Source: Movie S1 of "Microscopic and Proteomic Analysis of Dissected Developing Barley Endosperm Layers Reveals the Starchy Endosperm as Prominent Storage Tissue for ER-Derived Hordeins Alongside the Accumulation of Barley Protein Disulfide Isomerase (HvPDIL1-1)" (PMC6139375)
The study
The authors compare proteins of the aleurone, subaleurone and starchy endosperm in developing barley grains, and use microscopy to locate hordeins (storage proteins) and protein disulfide isomerase, an ER protein-folding enzyme.

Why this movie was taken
It is the live-imaging part of the work, alongside antibody staining of sections. Starchy endosperm of a transgenic barley line (variety Golden Promise) carrying OsTIP3::spGFP-OsPDIL1;1 is filmed by confocal microscopy. Green is GFP fused to rice PDIL1;1, used as a marker of the ER lumen; the paper also describes it in ER-derived protein bodies. Starch granules are not stained; the paper marks them with asterisks in stills from this movie, but the file has no labels. Single panel, 29 frames. The methods and caption give a 4 s interval and a 2 min movie; the figure legend says 5.2 s. Grain age is not stated for the movie, and there is no clock or scale bar in the frames.

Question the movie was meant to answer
How do the GFP-labelled ER structures behave over time in living starchy endosperm, including around starch granules?

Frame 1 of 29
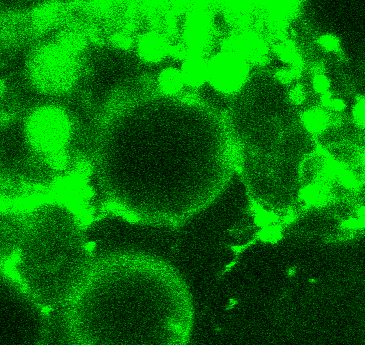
The barley starchy endosperm is a storage tissue, and its cells make starch and protein at the same time. Starch granules grow inside amyloplasts, while hordeins are made on the rough ER and enter its lumen, where protein disulfide isomerase helps form and rearrange their disulfide bonds. From other work on cereals, some prolamins stay in the ER and aggregate into protein bodies, while others reach the storage vacuoles. GFP-PDIL1;1 reports where the enzyme-containing lumen lies, not hordein itself, and filming it live tests whether this ER still moves and remodels among the packed granules.

At the start, the ER is pressed into the spaces the granules leave. Large, rounded, unlabelled bodies, most likely starch granules, are wrapped by weak, diffuse rims of GFP, consistent with ER or ER-containing cytoplasm around each amyloplast. Where neighbouring granules meet, the labelled lumen widens into dense patches, and one patch continues into a thin, broken strand, probably an ER tubule or a thin cytoplasmic strand. Many bright, round bodies could be ER-derived protein bodies or dilated ER; the marker alone cannot separate them, and saturation hides their interiors. One frame cannot show which of these compartments are connected or moving.

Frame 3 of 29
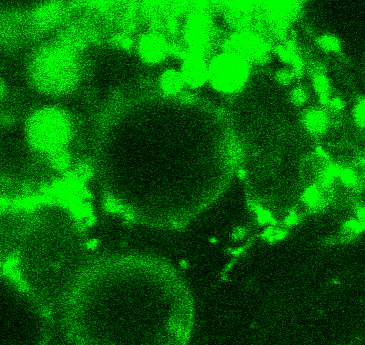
The ER is dividing into slow and fast parts. The granules and the large round GFP-filled bodies hold their places over these roughly 8–10 s, so they act as a near-static scaffold, while the thin strand below the granule junction stays attached and its outer arm swings about a brighter node, with no clear change in length. In other plant cells, actin and myosin are the main drivers of ER tubule movement, although random jostling also shifts the network (PMC5216105), so pulling along actin is likely here but this movie does not test it.

Small GFP bodies in the dark space below the granules are at new sites in each frame, and a faint round one now lies beside the strand. They move too far between frames to be followed, so they could be streaming, drifting freely or crossing the focal plane.

The patch at the junction now resolves into separate lumps, but GFP dims across the field, so bleaching or a focus shift may simply have reduced saturation; I would not call it fragmentation.

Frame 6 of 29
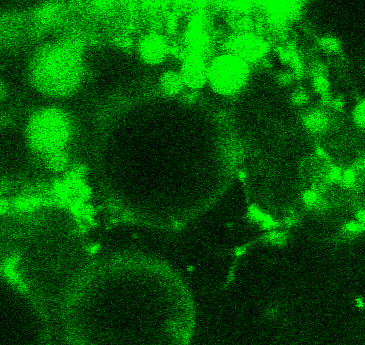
The ER strand is remodelling while its anchor at the granule junction holds. Over about 12–16 s it goes from lumpy and kinked, with a side spur, to a smooth thread, and ends thinner, with one bright node at its bend. An actin-pulled ER tubule, with lumen gathering at a bend or branch point, would behave this way, though a strand swaying through the focal plane could look similar. The round body beside the strand touches it, shrinks to a small remnant and then disappears; it may have joined the strand, but moving out of focus is as likely, so I would not call it fusion.

A second fine thread briefly skirts the neighbouring granule's margin and is gone by the end, suggesting peripheral ER too thin or mobile to stay in view.

My earlier claim that small bodies cannot be followed was too broad: one, far from the strand, is plausibly the same body taking short, irregular steps, more like wandering than steady streaming. Large bodies and granules stay put as GFP dims further.

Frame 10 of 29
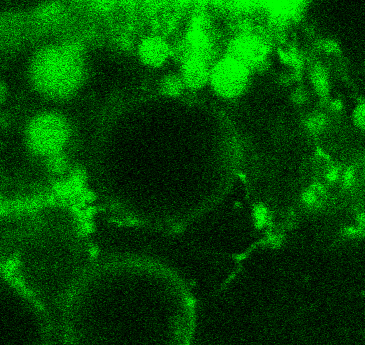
The ER around the granules keeps its attachments while its lumen shifts shape over about 16–21 s. The strand's outer arm swings, straightens and keeps roughly its length, while its bright node stays near the same place. In the last two frames a very faint side thread leaves that node, so I would now favour a branch point over a mere bend; three-way junctions are typical of tubular ER in other plant cells.

At the granule junction, the lumps round up and separate, then close up again, which suggests reversible crowding or dilation of ER rather than fission, though focus could contribute. Beneath the central granule, a compact GFP patch flattens into a streak along the granule margin, probably ER spreading over the amyloplast surface.

A bright spot ends on the lower granule's rim, near where a small body had lingered, but it cannot be followed continuously, so docking is unproven. Granules and large bodies barely move.

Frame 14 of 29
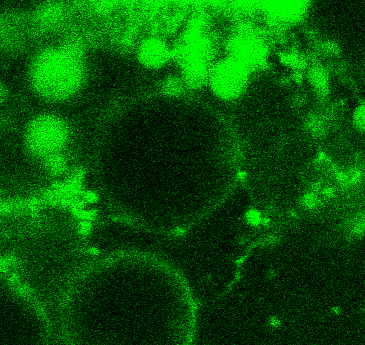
The ER at the strand's anchor is rearranging while the granules and large bodies keep their places, over about 16–21 s. The bright body beside the anchor rounds up, then forms a short chain of lumps reaching toward it, and ends rounded with one small bud-like lump, while the anchor patch dims and flattens. Lumen could be shifting through a narrow connection, or separate bodies could be jostling; focus changes could hide a link, so this is not proven separation.

The strand first straightens, then slackens into two kinks, as a tubule would if pulling tension rose and fell, probably through actin–myosin. The side thread at its node vanishes after the first frame, so a stable three-way junction is less likely than I suggested.

The spot on the lower granule's rim spreads or fades, weakening docking. In the dark space, two small bodies plausibly take short steps between the last frames. GFP brightens by about a fifth across the whole field in one frame, then resumes its steady dimming, so this is a change in recording and not new enzyme. The central granule's core also looks wider than at the start. Starch cannot grow that fast, so the focal plane is probably creeping toward the granule's widest level.

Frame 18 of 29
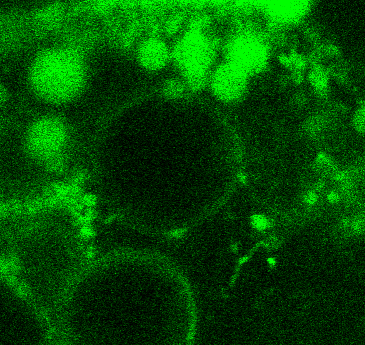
The ER at the strand's anchor seems to stay joined to its neighbouring bright body, although the link is visible only some of the time. Over about 16–21 s, a GFP-filled bridge runs from the body through the anchor patch into the strand, nearly fades, returns as a narrower neck, then vanishes as the body ends compact. Its return at the same site favours a thin lumenal neck that fills and empties, or tilts through focus, over chance jostling between separate bodies, as I had left open; repeated touching is still possible, and fusion is not shown.

The strand keeps its node while its outer arm swings and ends shorter in view, by retraction or by leaving the plane. A small GFP body beside it lingers, changing from a dot to an elongated pair, a short rod and a dot again. It may be tethered or caught in local cytoplasm, while others in the dark space come and go.

At the left granule junction, lumps again crowd and separate, while granules and large bodies hold still.

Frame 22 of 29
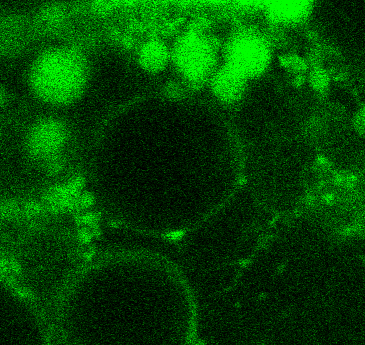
The bright GFP body beside the strand's anchor can leave the imaged plane independently of the ER around it. It stays compact for most of these roughly 16–21 s, shifts only slightly, then is gone within one frame interval, without a blurred remnant. Nearby ER stays visible, so bleaching or a general focus shift is unlikely. The strand does not brighten, giving no sign that the lumen emptied into it; transport away or movement out of the plane fits better, and one empty frame cannot separate them. The lumenal neck I favoured earlier is neither confirmed nor excluded.

The strand keeps its node and anchor patch. Faint, broken GFP now runs from the anchor toward the neighbouring ER-rich cytoplasm, so the strand probably belongs to a longer ER or cytoplasmic strand.

The lingering small body disappears too. A short thread, then scattered dots, appear nearby, but fragmentation cannot be traced. At the lowest point of the central granule, a GFP patch distinct from the earlier streak nearer the left junction brightens at the margin while the rest of the field dims. ER may be gathering there, but the granule's rim is also shifting and sharpening slowly, so ER coming into focus would look the same.

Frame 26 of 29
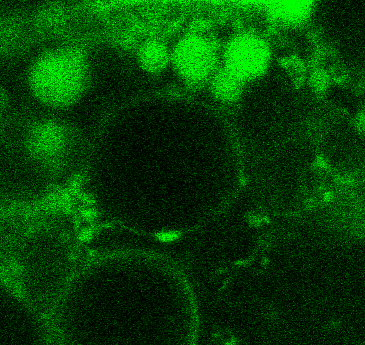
The ER beside the strand's anchor again holds a GFP-filled body, one frame interval after that site looked empty. Its return to almost the same place favours a body held locally that dips out of the focal plane over one carried away, though a new arrival cannot be excluded. Over about 16–21 s it is compact, dims, brightens with a small tail, then ends as an elongated pair of lumps, with a faint thread running nearby toward the ER-rich cytoplasm. This suggests a deformable ER swelling or a tethered body; it does not show division.

The strand keeps its node while its outer arm straightens and lengthens in view, then kinks and breaks up, as actin-driven pulling and slackening might produce. A brief spur below the node gives way to a separate dot, but pinching off is unproven.

Beneath the central granule, the GFP patch slides slightly along the margin toward the left junction, and a finer thread now links it more clearly to that junction, supporting continuous ER there. Beside the lower granule, at the edge of view, a bright small body is present in every frame. It could be one body held near the amyloplast or several passing in turn, unlike the bodies in the open dark space, which still come and go. Granules and large bodies keep their places.

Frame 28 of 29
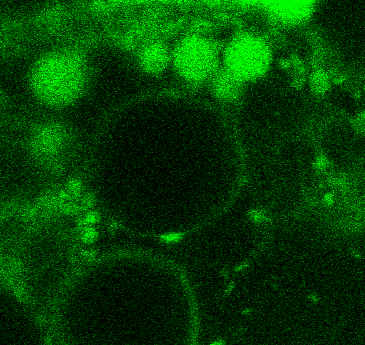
The ER body beside the strand's anchor draws back into one lump over about 8–10 s, so its earlier paired shape was reversible and not division. It stays in place, ending with a short taper toward the strand, which supports a deformable swelling or tethered body. The faint thread toward the ER-rich cytoplasm is lost from view.

The strand first shows more continuous lumen from near the anchor to a forked, kinked outer end, then breaks into short segments as its upper part fades. Uneven lumen filling or tilting through focus could explain this; permanent severing is not shown. A small body sits against the fork for one frame and then leaves it, while others appear in the dark space, too far apart to link. A bright body is still present beside the lower granule at the edge of view.

Beneath the central granule, the GFP patch reverses its recent slide and moves back along the margin, away from the left junction, as its connecting thread dims. It therefore shifts to and fro about the granule's lowest point and does not spread steadily around the amyloplast. At that junction, crowded lumps merge and then separate into two round ones, continuing the reversible rearrangement. Granules and large bodies keep their places.

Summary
Barley starchy endosperm packs starch-filled amyloplasts together with the ER that makes and folds hordeins. GFP-PDIL1;1 shows where that ER lumen lies. Over about 108–140 s (4 or 5.2 s intervals; the file's last frame is blank), rounded unlabelled bodies, most likely starch granules, and large GFP bodies formed a slow scaffold. I described them as holding place between short sets of frames, but across the movie the upper large bodies and the central granule's lower margin shift the same way, by about a tenth of a granule diameter. The facing rim of the lower granule moves the opposite way, and both granules' dark cores widen. Starch growth is far too slow for this, and sideways drift alone cannot do it, so the focal plane probably creeps through the tissue.

Within this scaffold, a thin ER or cytoplasmic strand kept a recognisable node while its outer arm smoothed (20–26 s), kinked (52–68 s) and broke into visible segments (108–140 s). The body beside its anchor changed shape, vanished at 84–109 s and returned one frame later. Lumps at the left granule junction repeatedly crowded and separated. GFP dimmed steadily, as bleaching would, apart from one jump across the whole field at 44–57 s that reflects recording and not biology.

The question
Partly answered. The ER in living starchy endosperm is dynamic, but unequally so. ER around granules and large GFP bodies persists with little independent movement, while the fine strand and small bodies rearrange between frames (1, 6, 14). Granule junctions hold crowded lumps that reshape (14, 28). A GFP patch at the central granule's lowest point brightens (22) and slides to and fro along the margin (26, 28). The movie does not prove fusion, fission or protein-body formation: each candidate was reversible, untrackable or open to focal change (14, 22, 26, 28). A single plane and marker also cannot show hordein, lumenal continuity or the motor.

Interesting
The patch beneath the central granule stays at its margin and brightens while most GFP dims. It could be a stable ER–amyloplast contact, ER squeezed between granules, or ER brought into focus as the plane creeps. Persistence is fairly certain; accumulation and contact are guesses. In other plant cells a loose, continually rearranging ER cage surrounds plastids and makes transient contacts (PMC10726010). A plastid-envelope marker, z-stacks and electron microscopy would test it.

Small bodies in the open dark space wander irregularly and rarely persist between frames, whereas a bright body is present beside the lower granule from about 88–114 s to the end, though it may not be the same one throughout. The dark space could be a vacuole, with the strand crossing it: in barley subaleurone, storage vacuoles hold ER-marked bodies and mobile membranes, and some rupture (PMC4071841). It could also be a cut cell. Confidence is low. A tonoplast marker and faster volumetric tracking would distinguish these; actin inhibition would test for active transport of both bodies and strand.

The body beside the anchor disappears and returns at nearly the same site while its neighbours stay in view, sometimes with a bridge or taper. It may be an ER swelling tethered by a thin neck, moving in depth by itself. Confidence is moderate for local retention, low for lumenal connection. Photobleaching the body and measuring recovery, with z-stacks to exclude focus, would test it.

